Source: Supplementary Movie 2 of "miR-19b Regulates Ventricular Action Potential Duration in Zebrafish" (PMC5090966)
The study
The authors reduce the microRNA miR-19, or single isoforms of it, in zebrafish embryos with morpholinos injected at the single-cell stage (and with CRISPR/Cas9 for one isoform), and examine heart function.

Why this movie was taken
The paper cites Movies 1 and 2 together, where embryos injected with MO19, a morpholino against all four miR-19 isoforms, are compared with control-injected embryos. The file has no caption of its own; by order, Movie 1 is probably the control and this one the MO19-injected embryo, but this is not stated. It shows one live embryo in a single panel, in transmitted light (brightfield), with head and heart region in view, mounted in methylcellulose. The stage is probably 48 hours post fertilization, as in the matching still images. There is no fluorescent marker; grey levels only show tissue contrast and movement. 257 frames; frame interval not given and no clock printed. Scale bar 0.2 mm.

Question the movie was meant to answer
How does the heart beat and contract in this embryo, and what do the heart region and the embryo around it look like?

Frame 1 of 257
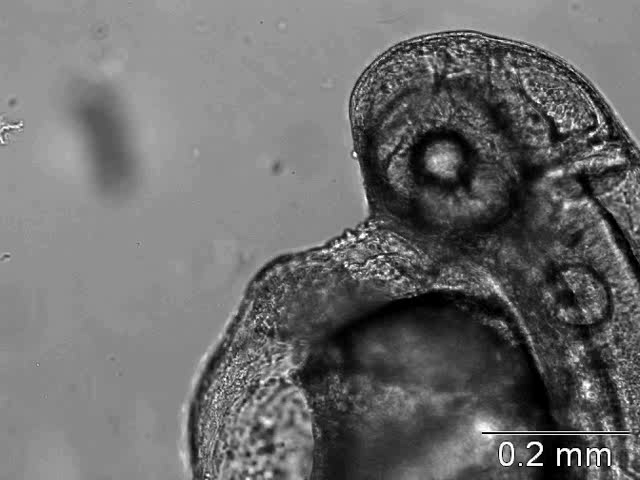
This is the front of a living zebrafish embryo in side view, with the eye and its lens, the otic vesicle behind it, and the dense yolk below. The heart lies between head and yolk. By about two days it is normally a looped pump: pacemaker cells at the inflow end start each beat, the atrium fills from veins crossing the yolk, then the ventricle drives blood toward the head and trunk. MicroRNAs such as miR-19 repress sets of messenger RNAs, so blocking all four isoforms should release their targets, and the movie tests whether the heart still shapes itself and pumps. Zebrafish embryos can survive several days without circulation (PMC7554775), so defects can be watched live.

The embryo is structurally intact here, but the region in front of the yolk bulges well beyond the throat, and its skin stands away from the yolk. That suggests pericardial swelling, as when fluid builds up around a weak heart, though tissue fills much of the space and viewing angle could contribute. No clear looped chambers stand out. The speckled, sharply rounded patch beside the yolk could be a lobe of mottled yolk or pooled blood cells; one frame cannot say. The eye is only lightly pigmented, from delay or pigment-blocking treatment. One frame cannot show beating or flow.

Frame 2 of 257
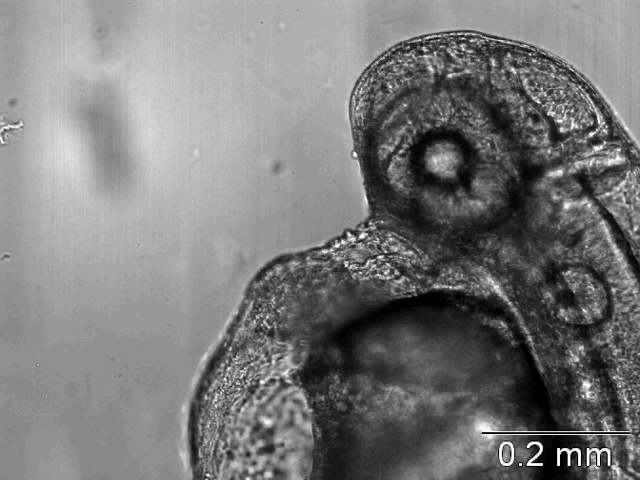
The embryo does not visibly change over this single frame step. The skin over the swollen region in front of the yolk, the speckled patch beside the yolk and the tissue under the throat all keep their outlines, and the head stays still, so no body twitch is mixed in with any heart movement. The brightening of the medium around the embryo is a change in illumination, not tissue movement.

This stillness does not show that the heart has stopped. A healthy heart at about two days normally beats around two to three times a second, with a pause while the chambers refill, so two neighbouring frames may fall within one phase of a beat, and the frame interval is unknown. A weak heart hidden within the swollen region could also contract without moving the skin above it. Telling these apart needs rhythmic movement, or its absence, over many more frames.

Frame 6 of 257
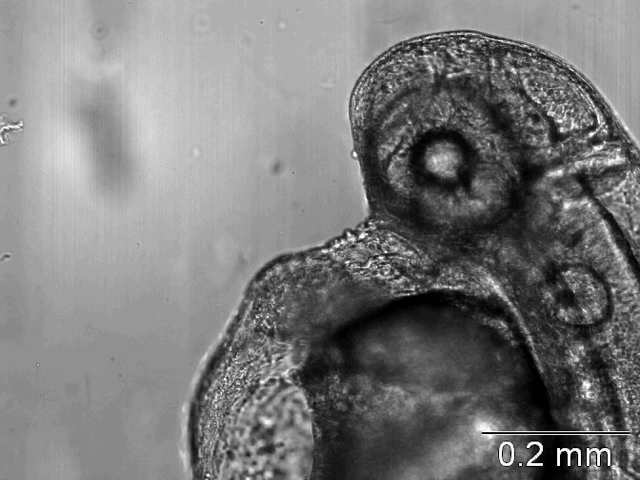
The heart is starting a slow movement, probably the opening part of a beat. The tissue between throat and yolk begins to narrow over these few frames: its yolk-facing edge creeps toward the throat while its head-facing edge starts to sink, each by only a micrometre or two. The border it shares with the smoother, darker area beside it also shifts toward the throat. Because the eye, otic vesicle and outer skin hold still, this is local movement rather than a twitch of the whole body.

Contracting muscle in a heart chamber is one likely cause; the neighbouring area filling and pressing on this tissue is another. The chamber walls are too indistinct to say whether atrium or ventricle is involved. The skin over the swollen region does not move yet, which says little about fluid beneath it, since the movement is still small and lies near the throat. The speckled patch beside the yolk shows no flow, so pumping is not demonstrated. A beat requires the tissue to return and repeat the movement.

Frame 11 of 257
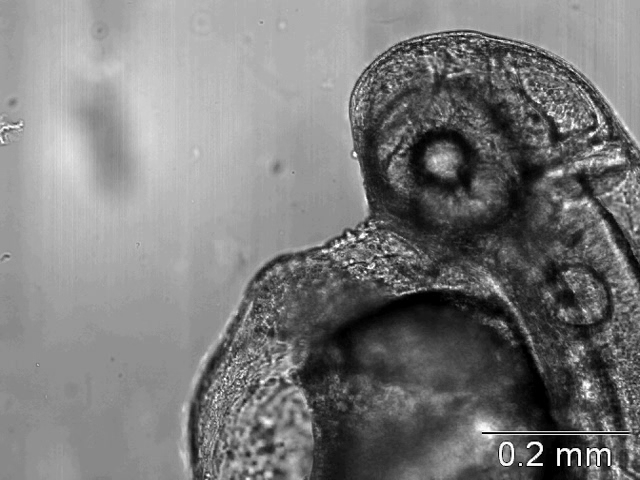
The heart continues and completes the slow narrowing that began near the throat, with no return yet. The tissue there changes fastest around frames 8 to 9, losing its wavy contour and rounded cell outlines and becoming compact and granular as its head-facing and yolk-facing sides draw together. By frame 11 the change has nearly stopped, in a form unlike either frame 2 or frame 6. A few granular cells near the front skin then begin to shift, the pale line just inside that skin brightens, and tissue beside the yolk starts to stir. The head and outer skin remain still.

A slow local narrowing followed by a brief halt suggests one part of the heart acting ahead of another. The throat tissue could be a chamber contracting first, as an atrium normally does, or it could be squeezed while the smooth area beside it fills. No chamber outline can be followed, so this remains a guess. The speckled patch does not change, and no stream of cells is visible.

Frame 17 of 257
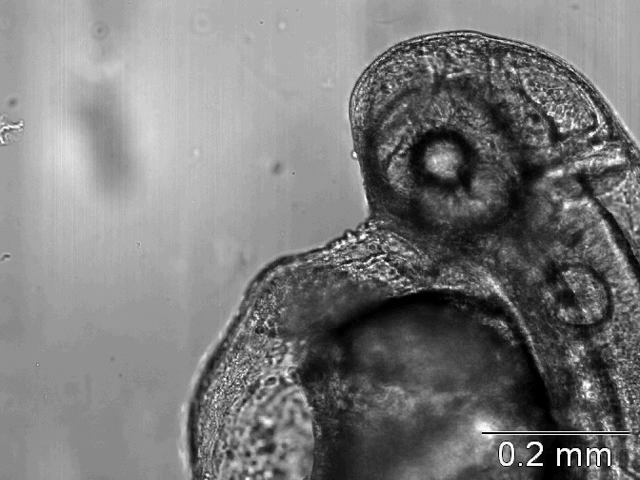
The heart makes its main stroke, which follows directly on the slow movement near the throat. From about frame 12 the whole heart region moves together: a layer under the skin steps inward by roughly 8 micrometres, the outer skin dips by about 2, and the yolk-side margin of the smooth area is drawn toward the throat. The skin-side and yolk-side margins of the smooth area thus approach each other, so it is probably a contracting heart chamber. The stroke is half complete by frame 13, nearly full by 15 to 16, and still held at 17, while the head stays still.

As the smooth area narrows, the compact tissue under the throat reopens into streaked, wavy folds, its head-facing side lifting back toward the head. Narrowing first in one place and then in its neighbour, with the first reopening, is how two chambers working in sequence would look; simple pulling by one chamber could also do it. The speckled patch stays almost fixed and no streaming is visible, so effective pumping is still not demonstrated.

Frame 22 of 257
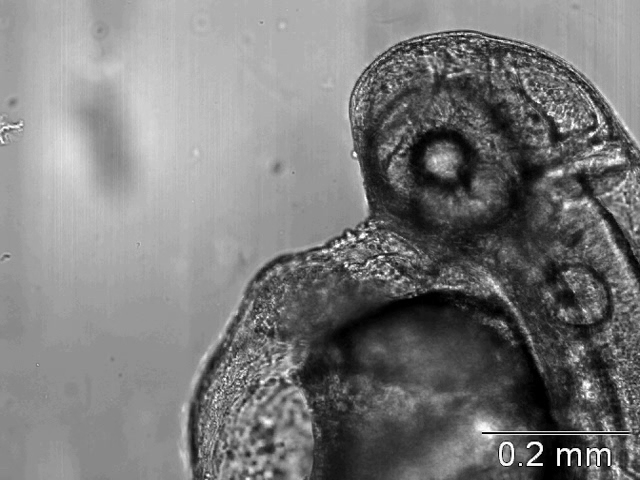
The heart releases its first main stroke and returns to the state in which the movie began. The folds under the throat stay drawn up through about frame 18, then between 19 and 21 the inner layer moves back out, the outer skin rises to its resting position, and the yolk-facing edge of the throat tissue drops back toward the yolk. By frame 22 that tissue again has its curved contour and rounded cell outlines, almost as in frame 2. One full cycle, made of a slow narrowing near the throat, a main stroke and its release, therefore lasts about 20 to 22 frames; the rate is unknown without the frame interval.

The far end of the smooth area, next to the yolk, relaxes too, as does the pale tissue between it and the speckled patch. That site could be the inflow end, where veins normally reach the atrium, though passive tugging would look similar. No cells visibly leave the speckled patch, so the evidence supports beating more than effective pumping.

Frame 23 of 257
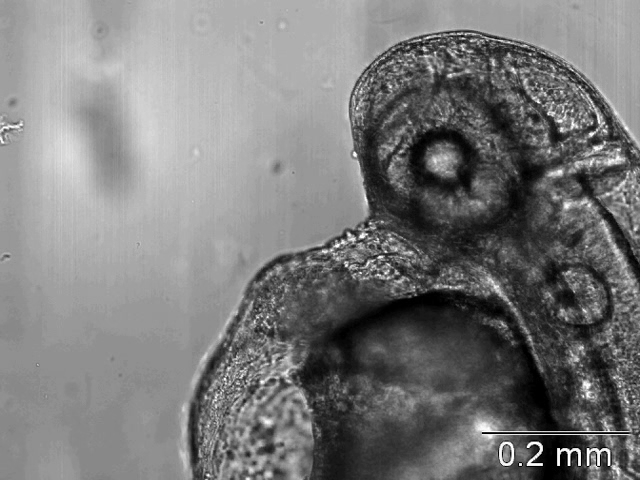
The heart is probably in the quiet phase between beats, as its tissue barely changes over this single frame step. The tissue under the throat keeps its curved contour and rounded cell outlines, and the smooth area and the pale tissue at its yolk end hold their positions. This fits the slowing at the end of the release, when heart muscle would be relaxed and the chambers could refill before pacemaker cells fire again. No filling is visible, however, and one step cannot show how long the pause lasts.

The dark spots in the speckled patch also keep their arrangement. They held it through the stroke just seen as well, which fits a lobe of yolk better than blood being moved by the heart. Their stillness here therefore says little about circulation, which would have to be judged from cells moving in vessels.

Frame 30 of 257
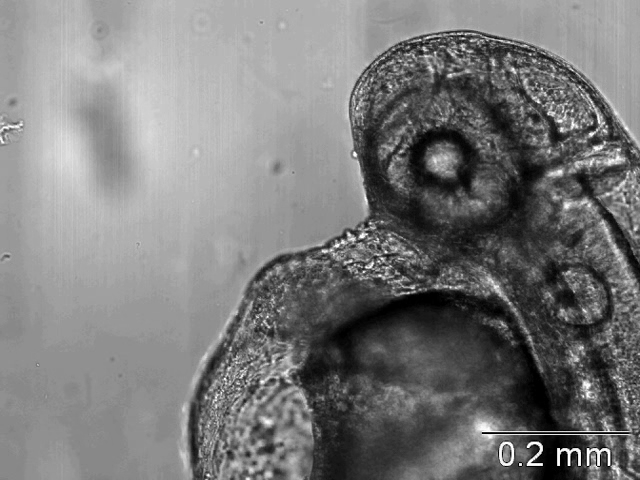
The heart passes from its quiet phase into the slow opening movement of the second cycle. The tissue under the throat creeps only slightly through the first few frames, then from about frame 28 narrows faster and loses its curved contour and rounded cell outlines. At frame 30 it is part-way to the compact, granular form and looks much as it did near frame 8, some 22 frames earlier. The inner layer under the front skin, the yolk end of the smooth area and the outer skin have not yet moved, so the main stroke has not begun.

The return of this movement by itself, ahead of any wider contraction, makes a chance drift unlikely. It supports a repeating sequence driven by pacemaker cells, with one part of the heart acting before the rest, although filling of the smooth area against the throat tissue would look similar. The dark spots in the speckled patch keep their arrangement, as fixed yolk would.

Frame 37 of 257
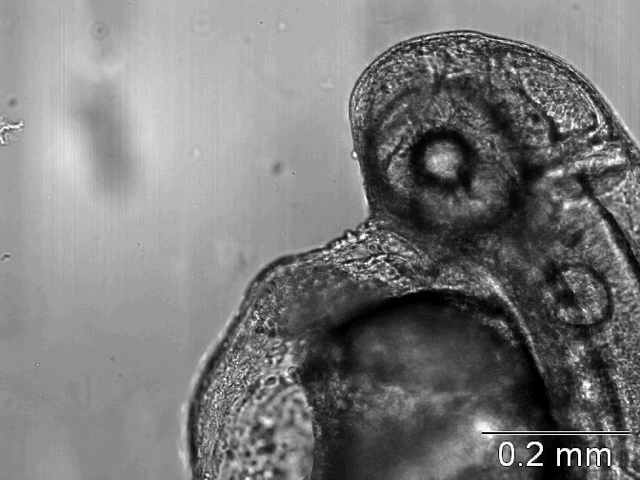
The heart makes the main stroke of its second cycle. The tissue under the throat finishes narrowing by about frame 32 and stays compact for a frame or two; then between about 33 and 36 it is drawn quickly into wavy folds that persist to the end. This stroke comes about 20 frames after the first and ends in nearly the same form, so the rhythm is repeating.

As the folds form, the layer under the skin steps inward, the outer skin dips slightly, and the yolk-side margin of the smooth area is pulled toward the throat. The smooth area's margins thus approach each other again while the throat tissue opens, as if one chamber contracts while its neighbour refills; a single tube pulling on loose tissue could look similar. The pale line inside the front skin fades as the pull reaches it.

At the rim of the speckled patch, small rounded profiles shift, yet the dark spots inside keep their arrangement. The contraction tugs on this margin without visibly moving anything through it, as expected if the patch is yolk, so it gives no measure of pumping.

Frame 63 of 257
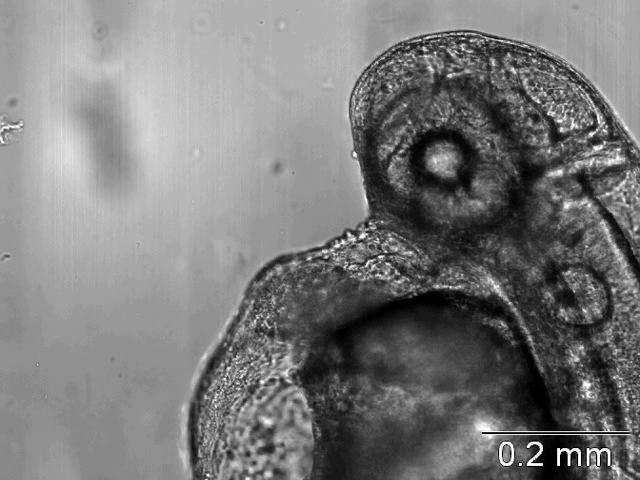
The heart releases its second stroke and completes a third, without a lasting change in form or action. The second stroke lets go by about frame 41, and the throat tissue settles into its curved, quiet state by the mid-40s. It then narrows slowly, changing fastest near 50 to 51, before the main stroke at about 56, some 22 frames after the previous one. That stroke is held for about six frames and is just letting go at the end. The same order, throat tissue first and wider contraction about five frames later, suggests that conduction between the two sites is preserved, if both are heart muscle.

The smooth area still lacks traceable chamber walls, and the swelling in front of the yolk keeps its outline apart from a small dip of the skin with the stroke. Fluid is thus not visibly accumulating or draining on this timescale.

The dark spots in the speckled patch keep nearly the same arrangement. If they were blood cells, repeated contractions would have failed to move them; fixed yolk explains this more simply.

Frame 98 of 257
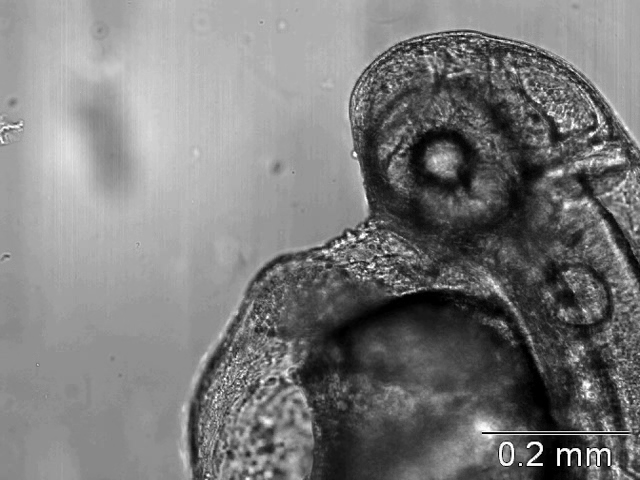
The heart makes its fourth stroke and starts its fifth, with no lasting change in the tissue. The throat tissue narrows before frame 77, is drawn into streaked folds from about 78 to 83, and is released by about 85, keeping its wavy contour and rounded outlines through about 90. It then narrows again, fastest near 94 to 95, and is compact at 98, where the next main stroke is just beginning. The strokes are about 21 frames apart.

The compact state is thus reached just before each stroke, by the slow narrowing near the throat, and is not the resting state. Two unequal movements in each cycle, in a fixed order, fit two heart regions acting in sequence, such as atrium then ventricle, though the throat tissue could instead be pressed by a filling neighbour. Pacemaker firing and relaxation both persist. No stream of blood is visible, so strong pumping is still not shown. The swollen region keeps its outline, and the dark spots in the speckled patch hold their arrangement, as fixed yolk would.

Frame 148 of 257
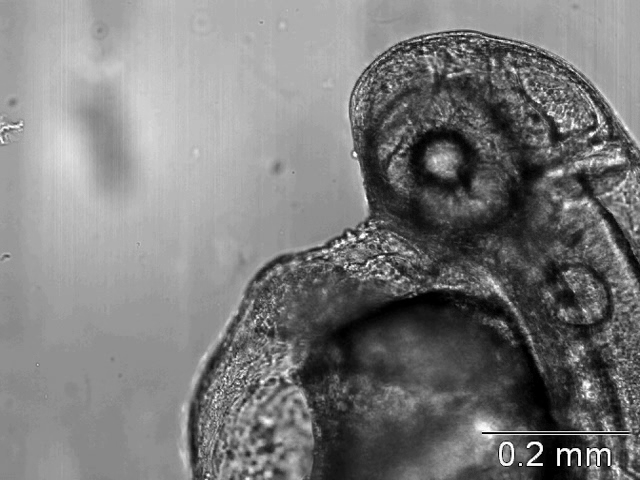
The heart completes the stroke that had begun and makes two more, near frames 120 and 141, at the same 21-frame spacing and with no lasting change in strength or reach. In the latest cycle, the tissue under the throat has settled to a wavy contour by about 127 to 132, then narrows slowly into its compact state, fastest near 136 to 137. After a short halt it is drawn into streaked folds between about 141 and 145, and by 148 it has let go and again resembles frame 127.

The truly quiet part of the cycle is therefore short: it lies between the release and the slow narrowing. The repeat of that narrowing about five frames before every stroke fits two steps of one beat triggered by the same pacemaker signal, with no dropped or extra stroke.

As the folds form, the pale line inside the front skin fades and small profiles at the rim of the speckled patch shift, so the pull reaches toward the yolk. The patch interior and the swelling keep their form, and no cells stream through the trunk or head, so the heart moves its surroundings without demonstrated blood flow.

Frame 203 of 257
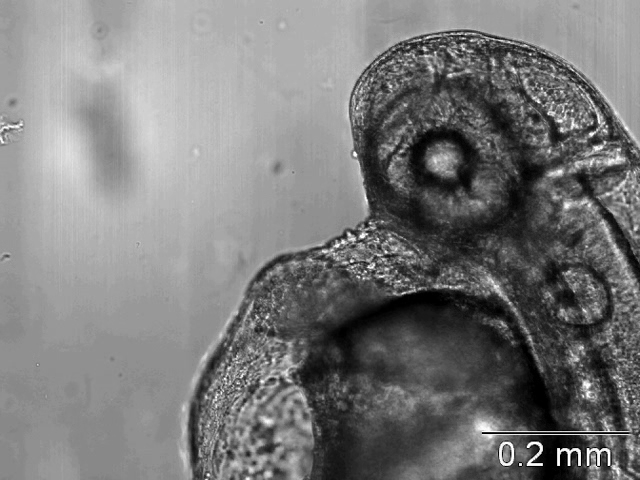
The heart keeps its beat at the same strength, with strokes near frames 162 and 183 and no lasting change in the tissue. In the latest cycle, the tissue under the throat is compact at about frame 182, opens quickly into streaked folds by 187, and settles through a wavy contour by about 195. It then narrows again, fastest near 199 to 200, and is compact at 203, just as the next main stroke starts. Quick contraction, release, a short pause and a slow narrowing near the throat make up one cycle.

The strokes stay about 21 frames apart and each follows its narrowing by the same delay, so the rhythm and the order of the two movements are steady.

During the stroke the skin-side and yolk-side margins of the smooth area draw slightly together, as expected if it is a contracting chamber, but no blood is seen leaving it. Ejection is still not shown. The swelling persists unchanged, consistent with stable fluid build-up, though this does not prove it.

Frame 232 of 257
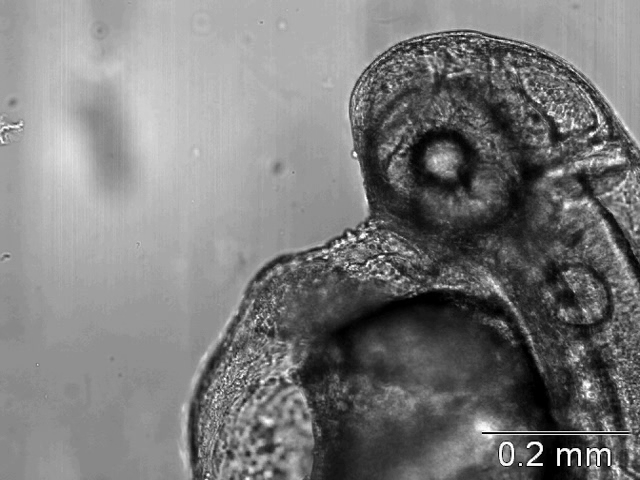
The heart makes two more strokes, near frames 204 and 226, with the same reach and spacing as before, and the tissue shows no lasting change. After the first, the throat tissue is released to a wavy contour by about frame 211, then narrows slowly, fastest near 220 to 221, and is compact by 222 to 224. It is pulled into streaked folds by 227 to 229 and is letting go at 232. The main stroke is held for about six of the 21 frames in each cycle; the rest is release, a short quiet phase and the slow narrowing that precedes the next stroke.

The equal spacing shows no sign that beats fail to reach this tissue. A constant delay between the two movements fits regular conduction through the heart, although it cannot be said which chamber each belongs to.

As the folds form, small profiles beside the yolk shift and the pale line inside the front skin fades, so the pull spreads through the region. The swelling persists and no blood is seen moving, so rhythm is better supported than output.

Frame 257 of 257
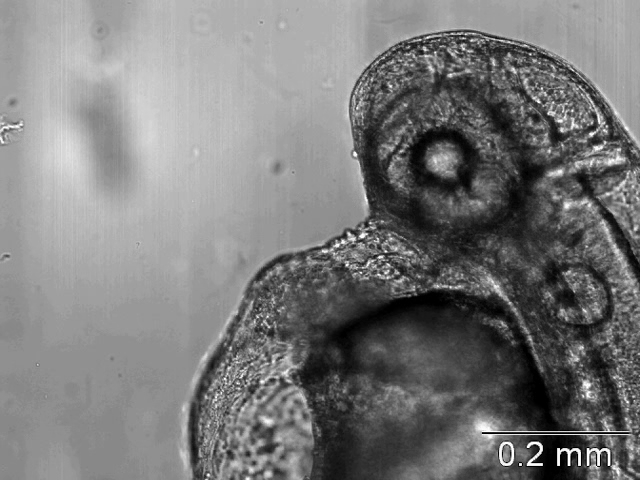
The heart completes one more beat, so its rhythm lasts to the end of the recording. The tissue under the throat narrows slowly, fastest near frame 241 to 242, and is compact by about 245. The main stroke follows at about 246 to 247, drawing it into streaked folds by 249; release comes near 253, and by 257 the tissue has returned to the wavy, rounded form of the quiet phase. This stroke follows the last by about 21 frames, and the skin dips by the same 2 micrometres as in the first.

With the stroke, the pale line inside the front skin fades and small profiles beside the yolk shift, but no cells stream through the heart region, the trunk or the head. Pacemaker activity and contraction thus persist, in a steady two-step order, in a heart region that looks swollen and poorly shaped. If this is the MO19 embryo, heart shaping and output may be impaired while beats are still initiated regularly; whether they are initiated more slowly than normal cannot be told from this recording alone.

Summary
A zebrafish heart at about two days normally beats when pacemaker cells at the inflow end fire, the muscle shortens in sequence, and the chambers then refill. Here the heart region beats throughout. It makes twelve main strokes, from near frame 13 to near 246, about 21 frames apart (20.5 to 22.2). Each cycle has two movements in a fixed order. First, tissue under the throat narrows slowly for about nine frames, going from a wavy contour with rounded cell outlines to a compact, granular form, while the rest of the region is still. About five frames after this change is fastest comes the main stroke: a layer under the front skin steps inward by roughly 8 micrometres, the outer skin dips by about 2, the margins of the smooth area draw together, and the throat tissue reopens into folds. The stroke is held for six to seven frames, nearly a third of the cycle, then released. Strength, timing and form do not change lastingly, and the head stays still.

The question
The movie answers partly. It clearly shows a regular, repeating, two-step contraction. The rate in beats per minute cannot be given without the frame interval. In Movie 1, probably the control, the heart cycles every 12.7 frames; if both were recorded at the same frame rate, this heart beats about 40% more slowly, but that is not stated. In Movie 1 blood visibly streams over the yolk and through vessels of head and trunk. The same comparison of frames finds no such streaming here, so circulation is probably weak or absent, although focus and view differ. Chamber walls cannot be traced, so looping and ejected volume remain unknown. The heart region bulges in front of the yolk in every frame, far more than in Movie 1, which suggests pericardial swelling; moving tissue lies close beneath the skin, so fluid is unproven. The eye, lens and otic vesicle are present. In other work a defined dose of miR-19a is needed for correct heart development (PMC4677400), but one embryo of unconfirmed identity cannot show that miR-19 loss caused these features.

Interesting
First, the throat tissue narrows before every main stroke and opens during it. This could be an atrium contracting ahead of a ventricle and refilling as the ventricle empties, so that conduction between them is preserved. Alternatively, the smooth area fills slowly and presses on the throat tissue until it contracts. I am sure of the order, not of the chambers. Calcium imaging or a chamber-specific muscle reporter would decide.

Second, the heart beats without visible blood flow. The stroke may be too shallow to eject blood, the heart tube may be poorly shaped, or there may be few blood cells to see. A gata1 red-cell reporter or an injected tracer would separate these.

Third, small profiles at the rim of the speckled patch shift with each stroke, but its interior stays nearly fixed, and its texture resembles the mottled yolk of Movie 1. It is probably yolk rather than pooled blood, so it says little about circulation. Focusing through the patch, or the same red-cell reporter, would test this.

